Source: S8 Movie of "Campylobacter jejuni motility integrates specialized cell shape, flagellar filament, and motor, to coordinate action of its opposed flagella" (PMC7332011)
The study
C. jejuni has one flagellum at each pole. The authors label the filaments and film swimming cells at high speed to ask how two opposed flagella are coordinated, and what cell shape and filament composition contribute.

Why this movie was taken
It shows a cheY knockout in the flaA S397C background, used to lock the flagellar motors in counterclockwise rotation so that they do not switch. Filaments carry a cysteine in the major flagellin FlaA and are labelled with a DyLight maleimide dye (green, DyLight 488 in the standard setup); cell bodies are stained with the membrane dye FM 4-64 (red). The text cites this movie for swimming at high viscosity (broth with methylcellulose; concentration not stated). Single panel, two-colour fluorescence, probably epi-illumination. Field 15.6 × 15.6 µm (65 nm per pixel), 3.00 s in total; free swimming was recorded at 400 frames/s, but many frames in the file seem to be repeats, so the true frame interval is uncertain. No clock or scale bar is seen in the frames supplied.

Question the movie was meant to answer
When the motors cannot switch rotation direction, how do the cells swim, and where do the filaments lie relative to the cell body?

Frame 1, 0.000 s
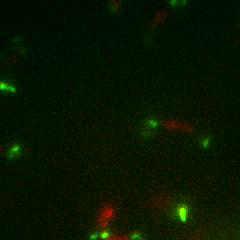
This is *Campylobacter jejuni*, a helical bacterium with a rotary motor and flagellum at each pole. Ion flow turns each motor, which spins a helical filament through a flexible hook, so two opposed propellers could pull against each other. Work on wild-type cells shows the solution: the leading filament folds back and wraps around the body while the lagging one trails, so with both motors turning counterclockwise, both push the same way. Phosphorylated CheY normally makes motors switch direction. Without CheY they should stay counterclockwise, so the movie tests whether cells can wrap and swim without switching. Methylcellulose adds viscous drag, which probably favours wrapping.

The clearest cell, near mid-field, has an FM 4-64-stained body about 2 µm long, with labelled FlaA beyond both poles and almost none along the body. Its two filaments therefore seem to extend outward, unwrapped, an arrangement in which their thrusts would oppose. The patchy label probably marks the in-focus parts of each helix. A cell cut off at the lower edge also has label near both ends. Elsewhere, compact FlaA signals lie beside faint or missing bodies, so their arrangement is unclear. One frame shows neither rotation nor swimming, and any delay or misalignment between the channels could displace filament from body.

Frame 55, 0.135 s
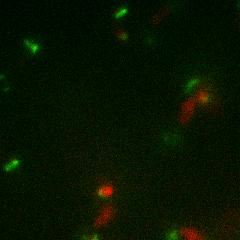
The mid-field cell is turning end over end rather than swimming forward. Its body swings steadily through roughly a right angle while its centre drifts only about 1 µm, and FlaA stays beyond both poles throughout. That strengthens the unwrapped reading and argues against a channel delay. Probably both motors are running counterclockwise, so the extended filaments push against each other. Their thrusts largely cancel, and a slight offset between their lines, perhaps from the helical body, leaves a torque that pivots the cell.

A second cell, near the upper-left edge, does the same: two FlaA arcs circle a dim, nearly stationary body, exchanging sides in about half a turn, so one of the earlier unclear signals belongs to a bipolar, unwrapped cell. Attachment to the glass could also cause pivoting.

The brightest filament, in the lower right, blurs into a halo and vanishes, presumably carried out of focus, while other bodies come into view. Motor spin itself is not resolved.

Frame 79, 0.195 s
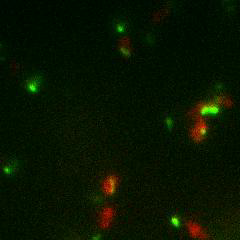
Several of these non-switching cells are swimming in the wrapped arrangement, so opposed motors do not always stall a ΔcheY cell. The clearest swimmer passes across the mid-field cell at about 40 µm/s. Its short body leads, a FlaA patch on that body shifts from side to side and once appears as an oblique arc, and a second filament trails behind, brightening as it comes into focus. The shifting patch is best read as the leading filament wound round the body and rotating, so that both counterclockwise motors push the same way. A cell near the top repeats the pattern more slowly, at about 12 µm/s.

At upper left, the bipolar cell keeps turning: its brighter filament sweeps about 90° clockwise around the dim, nearly stationary body (roughly 4 turns per second). The filament's outline meanwhile changes from bent to arched to compact, as expected of a spinning helix, though the frame rate cannot give a motor frequency.

The unwrapped mid-field cell keeps turning, by roughly another 35°, so both states coexist. Why it has not wrapped is unknown.

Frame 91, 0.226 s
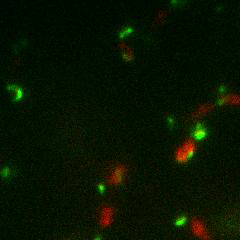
The wrapped state now shows its rotation cycle, with body, wrapped filament and trailing filament all changing together. In the clearest swimmer, the FlaA patch crosses from one side of the body to the other and back, and the body's tilt repeats with it, about every 15 ms. The trailing filament changes from bar to oblique to compact at a similar pace. The tilt probably reflects the helical body rolling against filament torque. The apparent 60–65 Hz may be aliased, so it is not a motor speed. The cell advances about 1.6 µm (roughly 50 µm/s) without reversing.

A second wrapped cell, in the lower half of the field, swims almost the opposite way at about 25 µm/s, FlaA-streaked body first and filament behind. Opposite headings rule out bulk flow and support self-propulsion.

The mid-field cell still has FlaA off one end, but a neighbouring body makes ownership of the other filament uncertain.

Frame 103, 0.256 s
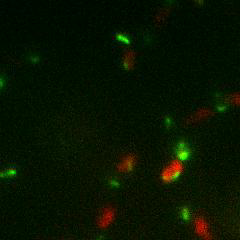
The wrapped state is holding through repeated cycles, as expected when neither motor can switch. The clearest swimmer passes through the same sequence twice: its trailing filament goes from compact to oblique bar to paired lobes, while the FlaA on its body changes sides and its body tilts in step. Each 15 ms cycle carries it about 0.8 µm, with no reversal or unwrapping. This lockstep fits wobble forced by the rotating filaments at least as well as body counter-rotation, although aliasing could create the match.

The second wrapped cell continues on its opposing course at about 30 µm/s. The upper cell makes about 14 µm/s, its trailing filament changing orientation more slowly, perhaps from slower rotation or sampling.

The mid-field cell barely advances, yet its free-end filament repeatedly dims and returns. That suggests the filament is still spinning without net propulsion, consistent with opposed thrusts, though ownership of the other filament remains uncertain.

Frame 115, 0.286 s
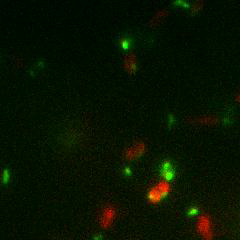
The wrapped, non-switching state holds through two more cycles: the clearest swimmer's trailing FlaA filament passes from paired lobes to compact to a crosswise bar every 15 ms, while the wrapped FlaA shifts across the body and the body tilts in step. It covers about 1.6 µm (54 µm/s) without reversing, as expected if both filaments keep pushing the same way. The second wrapped cell swims at about 32 µm/s with a different, less regular rhythm, so the pattern is not simply imposed by the camera, although aliasing still hides true rotation rates. In the slower upper cell, the trailing filament swings from one diagonal to the other in about 20 ms.

The mid-field cell pivots another 20–25° with little net travel. As the neighbouring body moves off, the disputed FlaA stays with the pivoting cell's end, so the ownership doubt now looks unnecessary: this cell probably does have an unwrapped filament at each pole, which fits opposed thrust.

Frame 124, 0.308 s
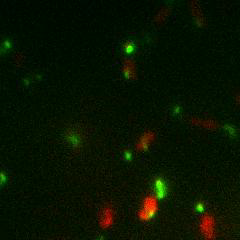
Both outcomes of counterclockwise-only rotation persist: wrapped cells swim, while unwrapped cells turn in place. The clearest swimmer completes another 1.5 cycles of 15 ms at about 50 µm/s, its wrapped FlaA changing sides as the trailing helix passes from paired lobes to crescent to hook. The second wrapped cell keeps to about 32 µm/s. A further body enters from the top at about 20 µm/s with FlaA near its leading end, so it may be wrapped too.

The upper-left bipolar cell turns about 35–40° around its dim body, its two filaments sweeping in opposite directions; the mid-field cell turns 15–20° in the same sense. Both fit offset, opposed thrusts, though surface attachment remains possible.

At lower right, a filament beyond one pole flips between crosswise and lengthwise about every 5 ms. Its body has swung about 65° clockwise since coming into view, around a point beyond its far pole at the field edge. Swinging about one end suggests either attachment there or opposed thrust from a filament that lies out of view.

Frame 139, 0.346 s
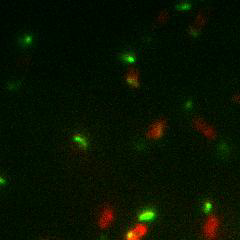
The unwrapped cells keep turning on the spot, and the way they turn suggests a cause. The mid-field cell pivots about 30° and the upper-left one about 60°, each with FlaA beyond both poles and little net travel, and again in the same sense. Two motors that are each counterclockwise seen from outside spin oppositely about the cell's long axis. Near the glass, their filaments would probably roll sideways in opposite directions, turning the cell without attachment. Two cells cannot establish this, and offset thrust remains possible. The lower-right cell also swings about 15° the same way, but around one end.

Wrapped cells still swim without reversing. The clearest swimmer nears the lower edge at about 45–50 µm/s, its wrapped FlaA changing sides and its trailing helix returning to a crosswise bar every 15 ms or so. The second wrapped cell holds about 32 µm/s. The cell that entered from the top makes about 20 µm/s, FlaA still near its leading end; its trailing filament remains uncertain.

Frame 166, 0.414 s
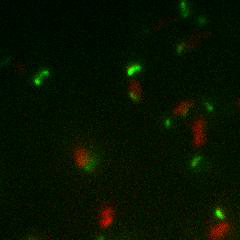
Turning in place now looks like a shared, handed behaviour of the unwrapped cells, which favours opposite rolling of the two filaments near a surface: thrusts that merely miss each other should turn cells either way. The mid-field cell rotates about 50° and the upper-left cell about 110°, both clockwise in the image, at roughly steady rates (about 2 and 4 turns per second). The lower-right cell swings about 30° clockwise, though around one end, so attachment could contribute. The sample remains small.

Left of centre, a body comes into focus as compact FlaA moves from above it to its lower side. The body does not visibly swing, so it gives no support to turning.

Wrapped cells keep travelling. The clearest swimmer leaves the field at about 50 µm/s without ever reversing, and the second advances about 2.2 µm (near 34 µm/s) with FlaA still across its body. The slower upper cell covers only 12 µm/s.

The cell from the top swims at about 20 µm/s with FlaA over or just beyond its leading pole, so wrapping is plausible but unproven. Its course is bending clockwise.

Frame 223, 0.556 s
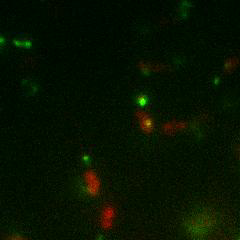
The non-switching population still divides into turners and swimmers. The upper-left cell carries its two FlaA filaments through more than 200° around a dim body (about 4 turns per second), and the mid-field cell turns about 80°, again clockwise. This continued handedness supports filaments rolling oppositely near a surface. The mid-field cell now also drifts at about 12 µm/s while its lower filament fades, probably tilting out of focus. Its thrusts may therefore not cancel fully.

The second wrapped cell swims on at about 30 µm/s and the upper cell at 15 µm/s, both trailing a filament; FlaA changes sides on the upper cell's body. Neither reverses.

The cell left of centre advances about 12 µm/s with one filament behind. Its front FlaA sits beside one flank for tens of milliseconds, moving far more slowly than FlaA on the wrapped swimmers. That suggests a paralysed leading filament swept along the body, and the study reports that paralysed filaments do not wrap.

The cell from the top carries FlaA along its leading half at about 20 µm/s, consistent with wrapping, while its course curves a further 40° or so clockwise.

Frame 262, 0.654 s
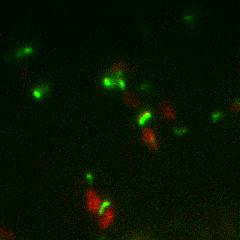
Wrapped-type swimming can be much faster than in the earlier cells. A newcomer from the top crosses toward mid-field at about 75–80 µm/s, its dim body leading and a bright FlaA filament spinning behind, without reversing. No wrapped filament is resolved on that out-of-focus body, so wrapping is only inferred. Other swimmers are slower: the upper cell and the one left of centre make about 11–14 µm/s, and the FlaA-fronted cell about 22 µm/s. Body length, wrapping geometry or distance from the glass could explain the spread.

The upper-left cell carries its two unwrapped filaments through about another half turn, and the mid-field cell turns about 60°, both still clockwise. This supports the near-surface rolling explanation. A separate bright filament drifts in from the left edge beside the upper-left cell.

Low in the field, a bright filament comes into focus between two bodies. It emerges from the flank of the cell approaching from left of centre and advances with it, so it is probably that cell's leading filament. Its slow passage from one flank to the other again fits a paralysed filament better than a rotating wrap.

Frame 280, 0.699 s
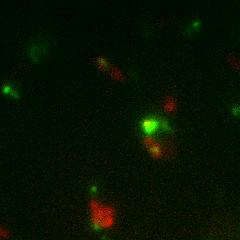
The fast newcomer shows how widely swimming performance varies when the motors cannot switch. It holds its heading at about 80 µm/s, dim body first and FlaA filament spinning behind, while the slower wrapped-type cell it passes continues at about 12 µm/s, its trailing filament still reorienting and FlaA appearing on its body. The brief FlaA glare is their filaments overlapping as the fast cell's defocuses, not bundling. Wrapping remains unresolved on the fast body; a cell with only one working flagellum could also swim without opposition.

The upper-left cell keeps turning clockwise, its brighter filament sweeping about 65° at a steady 4 turns per second. The blurred filament on its other side belongs to a different cell drifting past. In the upper centre, the FlaA-fronted swimmer emerges from the fast cell's path with its body swinging about 45°, as its wobble has done before.

Low in the field, the approaching cell advances until the bodies overlap. Its leading FlaA dims as it passes to the far flank and reappears there, still ahead of the body, so it remains extended or draped rather than shed.

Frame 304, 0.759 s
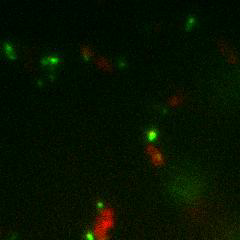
The wrapped-type swimmers hold very different speeds. The fast newcomer swims clear of its slower neighbour at about 70 µm/s, dim body first. Its FlaA filament separates, sharpens briefly, then spreads into a broad haze, so the cell is probably swimming steeply out of focus. The neighbour makes only about 10 µm/s. Its trailing filament passes through oblique and compact views to a crosswise bar, then back to compact as the body wobbles, so the motor is still turning despite slow progress.

The upper-centre cell, FlaA on its front half and another filament intermittently behind, advances at about 20 µm/s while its body tilts and recovers, as wobble in a wrapped cell would. It entered heading down the field and now heads back up: its course has curved clockwise by over 110°. Near-surface rolling of body and filaments would bend a swimmer's path in this way.

The upper-left cell sweeps about 90° clockwise (4 turns per second) as a neighbour's filament sharpens beside it. Low in the field, both FlaA signals leave with the passing cell, one ahead of its body and one behind, so neither belongs to the stationary cell.

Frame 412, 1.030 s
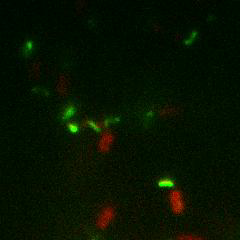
Counterclockwise-only motors still support sustained wrapped swimming, and a new cell shows it clearly. It enters from the left at roughly 50–60 µm/s, a compact FlaA filament trailing and an oblique FlaA streak crossing its body, as expected of a leading filament coiled around it. The established slow swimmer covers about 3.3 µm (12 µm/s) without reversing, and FlaA comes and goes on its body. Another cell descends from the upper centre at about 36 µm/s with FlaA only behind it. Its wrapped filament may be out of focus, or it may have one working flagellum.

The upper-left unwrapped cell sweeps its opposed filaments steadily through about 390° clockwise (4 turns per second). This constancy fits a motor-driven near-surface torque better than random tumbling. The mid-field turner's body fades out of focus, but a filament continues clockwise around the faint body until it sharpens again nearby, so it probably tilted and kept turning.

Low in the field, one body leaves and its trailing FlaA follows past the remaining, nearly stationary cell, so nothing here indicates unwrapping.

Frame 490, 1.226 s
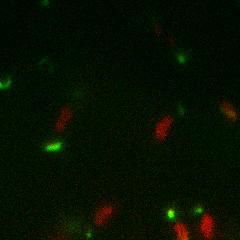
Turning in place continues in the same cells. The mid-field turner, back in focus right of centre, rotates about 120° clockwise (under 2 turns per second) with little travel, its visible FlaA passing from beside the body to above it. A cell rising from the lower edge swings about 80° clockwise along the arc traced earlier by the lower-right cell, at a similar rate, so it is probably that cell returning after a turn about its far end; a tether there is possible. The upper-left cell turns about 270°. All share one handedness, as filaments rolling near a surface would give.

Extended filaments do not always balance: a cell beside the upper-left one travels at about 12 µm/s with FlaA beyond both poles, the brighter filament leading. The trailing filament probably pushes harder, although brightness does not measure thrust.

The fast cell from the left keeps its heading near 55–60 µm/s before defocusing, and the slow swimmer makes about 10 µm/s. A bright FlaA spot briefly on the slow swimmer's body belongs to its turning neighbour. The descending cell (about 38 µm/s) shows FlaA only behind a fairly sharp body, making a single working flagellum more plausible. No reversals occur.

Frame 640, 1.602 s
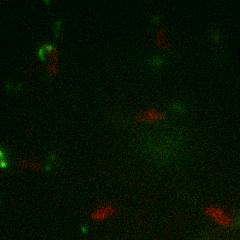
Unwrapped cells keep turning clockwise, and one inferred case is now better supported. The cell right of centre turns about 230° (under 2 turns per second), and FlaA appears beyond the opposite pole after half a turn, which indicates a filament at each end. The upper-left cell completes about 1.5 turns (4 per second) with its filaments opposed. The lower-right pivoting cell swings a further 60° or so and drops out at the lower edge. Probably each torque comes from filaments rolling oppositely near a surface.

The left-hand cell combines both motions: it drifts about 10 µm/s, brighter filament leading, while turning about 75° clockwise. Unequal thrust and rolling torque probably act together.

Wrapped-type swimmers still pass through. One descends at about 34 µm/s with an oblique FlaA streak on its body, and another climbs near the right edge at about 45 µm/s with FlaA over its body before blurring. A different cell enters at lower right, body first, at about 9 µm/s. None reverses.

The bright hook over a descending body at upper left is the turning neighbour's sweeping filament, so it does not show wrapping.

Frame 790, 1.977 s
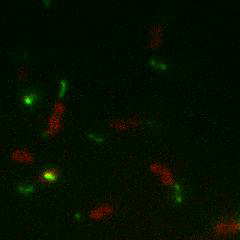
Rolling of opposed filaments remains the best explanation for turning, but being unwrapped does not always produce it. The mid-field cell turns another 180° clockwise (1.3 turns per second), now repeatedly showing FlaA beyond both poles, and the upper-left pair sweeps about 500° (nearly 4 per second). By contrast, the dim upper-right cell has FlaA appearing beyond either pole, yet barely turns or travels. It may lie too far from the glass for rolling to turn it, while opposed thrusts still cancel.

The cell that entered at lower right advances about 12 µm/s with little change of heading and a reshaping filament behind it. No FlaA is resolved on its body, so wrapping, unequal thrust and a single working flagellum all remain possible. The upper-left descender makes about 10 µm/s, with faint FlaA at its leading pole that could be wrapped or extended.

A newcomer from the left is probably wrapped: bright FlaA overlies its foreshortened body, with an arc trailing, at roughly 50 µm/s.

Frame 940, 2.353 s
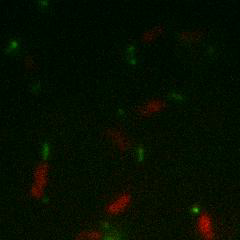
Wrapping is now shown most clearly without motor switching. A cell crosses from right to left at about 55–70 µm/s with FlaA zigzagging along its body, as turns of a coiled leading filament should, and a bright filament trailing. The left-hand newcomer holds the same arrangement on an almost opposite course (about 47 µm/s). Both keep their headings.

The cell low in the field, which had stayed in place for over 2 s, starts to move. As another body passes close beside it near 2.16 s, it swings about 35° counterclockwise and then swims away at about 9 µm/s, FlaA behind. The encounter probably freed it from the glass or altered its thrust balance.

Unwrapped cells keep turning clockwise. The upper-left pair sweeps about 500° (nearly 4 turns per second), the mid-field cell about 165°, and the slow upper-right cell about 50°. At lower right, a body turns about 45° along the arc seen before, probably the same pivoting cell.

The left-hand descender makes 11 µm/s without turning. Its faint FlaA repeatedly appears beyond the leading pole with no streak on the body, which favours an extended filament and unequal thrust.

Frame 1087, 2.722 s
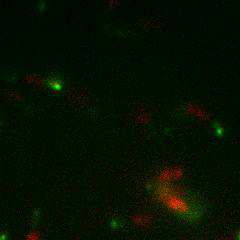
Speed alone cannot diagnose wrapping. A cell entering from the right swims at roughly 25 µm/s, as fast as some wrapped-type cells, yet FlaA sits just beyond its leading pole as well as behind it, with none resolved on the body. Its two counterclockwise filaments may oppose each other, with the rear one pushing harder, or the front one may be paralysed. The front FlaA then fades, through defocus or a change of shape, so later wrapping cannot be excluded.

Clockwise turning continues. The upper-left pair sweeps about 540° (4 turns per second), while the mid-field and lower-right cells each turn about 70° (near 1 per second) before blurring or leaving. The shared handedness still fits opposite rolling near the glass.

Several swimmers hold their headings at about 8–12 µm/s with FlaA behind, including the left-hand descender, whose leading filament is no longer resolved, and the cell low in the field that began moving after its encounter. A faster one low in the field makes about 40 µm/s. At lower right, the FlaA haze over a bright body belongs to an out-of-focus swimmer crossing it, so it does not show wrapping.

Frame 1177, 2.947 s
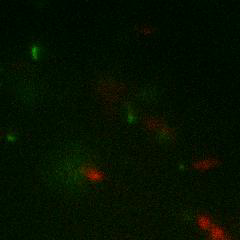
Both outcomes of locked counterclockwise rotation persist to the end. The upper-left unwrapped cell sweeps its filaments about 290° clockwise around its dim body (roughly 4 turns per second), still consistent with filaments rolling oppositely near the glass.

The swimmer from the right keeps its 25 µm/s pace, and compact FlaA reappears beyond its leading pole, travelling with the body. That favours an extended front filament, overpowered or paralysed, rather than wrapping. The bright lower-right cell is probably similar but slower (about 12 µm/s): FlaA shows briefly at its leading pole and then behind it, without turning.

The out-of-focus swimmer crosses on toward the upper left at about 57 µm/s, body first. FlaA haze also overlaps its body, so wrapping is plausible but unresolved.

No reversals are seen. CheY is therefore not needed for wrapped swimming, though why some cells stay unwrapped remains open.

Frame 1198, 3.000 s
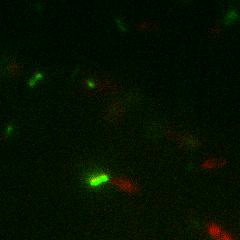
Counterclockwise-only motors are still driving forward swimming as the movie closes, but not every swimmer is demonstrably wrapped. A cell low in the field travels body first at about 37 µm/s. Its body goes from foreshortened to elongated as its trailing FlaA filament sharpens from haze into paired lobes, a zigzag, a compact form and a bar, so the cell is probably levelling into the focal plane while the helix spins. No FlaA is resolved on the body; a single working flagellum remains possible.

A dim cell right of centre makes about 30 µm/s with FlaA repeatedly over its front half and more behind, as wrapping predicts. A newcomer from the upper right (about 50 µm/s) shows FlaA only behind.

The swimmer from the right keeps FlaA at its leading pole at about 25 µm/s, supporting an extended front filament that is overpowered or not turning, though an overlapping body obscures its rear. The upper-left cell sweeps another 65° clockwise (3–4 turns per second), consistent with near-surface rolling. No reversals appear.

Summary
*C. jejuni* carries a rotary motor and helical filament at each pole. Two counterclockwise motors push the same way only if the leading filament wraps back around the body; if both extend outward, they oppose each other. Without CheY, the motors are expected to stay counterclockwise, and both arrangements appear. From 0.000 s, a mid-field cell with FlaA beyond both poles turned in place, and it was still turning after 2.3 s. From 0.195 s to about 0.4 s, the clearest wrapped swimmer travelled body first at roughly 40–55 µm/s, FlaA shifting across its body and a filament trailing. Another showed FlaA zigzagging along its body from about 2.05 to 2.2 s. The upper-left unwrapped cell turned clockwise throughout at a steady 4 or so turns per second. Others with FlaA beyond both poles advanced at roughly 10–25 µm/s, through unequal thrust or a paralysed front filament. A cell stationary for 2 s swam off after another passed it (about 2.16 s). I saw no reversals, nor any clear wrapping or unwrapping. Speeds assume the file's 3.00 s duration.

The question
The movie answers partly. Many non-switching cells swim steadily without reversing; the clearest have one filament on the body and one trailing (0.195–0.346 s; 2.05–2.2 s). Wrapped swimming therefore does not require CheY. Other cells keep filaments beyond both poles and turn in place (mid-field and upper-left cells) or advance slowly (1.226–1.602 s, 2.722–3.000 s). Several swimmers show FlaA only behind, so their leading filament is unresolved. Motor direction is inferred from genotype, not seen. The study reports that almost all wild-type cells wrap at 0.3% methylcellulose or more, so the unwrapped cells here hint that switching may help cells into the wrapped state; the concentration here is not given, so this is a guess.

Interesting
1. Sustained turning was always clockwise: in the mid-field, upper-left and lower-right cells, and slowly in one at upper right. A wrapped-type swimmer also curved clockwise (about 0.3–0.9 s), and three cells followed in the companion low-viscosity ΔcheY film turned the same way. Non-tumbling *E. coli* likewise circle clockwise near a solid boundary (PMC4438609). Filaments may roll in opposite directions beside the glass. I am fairly confident of the handedness, less so of the cause; the lower-right cell swung about one end and may be tethered. Tests: image at known heights and at the opposite surface, where handedness should reverse, and use motors locked clockwise.

2. Front FlaA does not always mean a rotating, wrapped filament. One swimmer (0.45–0.8 s) carried compact FlaA slowly from flank to flank, as the paralysed filament does in the study's companion film, whereas FlaA on wrapped bodies changed every 10–15 ms. Confidence is moderate. Test: image both filaments fast enough to measure each rotation rate, with speed per cell.

3. Wrapped and unwrapped cells coexist despite the same genotype and medium. In bipolar *Helicobacter suis*, swimming with both bundles extended is slower than with one wrapped, and was not seen in mucin (PMC6158295). Without switching, cells may be trapped in whichever state they entered, or body shape and filament length may set the wrapping threshold. Coexistence is well supported; its cause is a guess. Tests: track single cells for minutes, step the viscosity, and restore CheY inducibly.

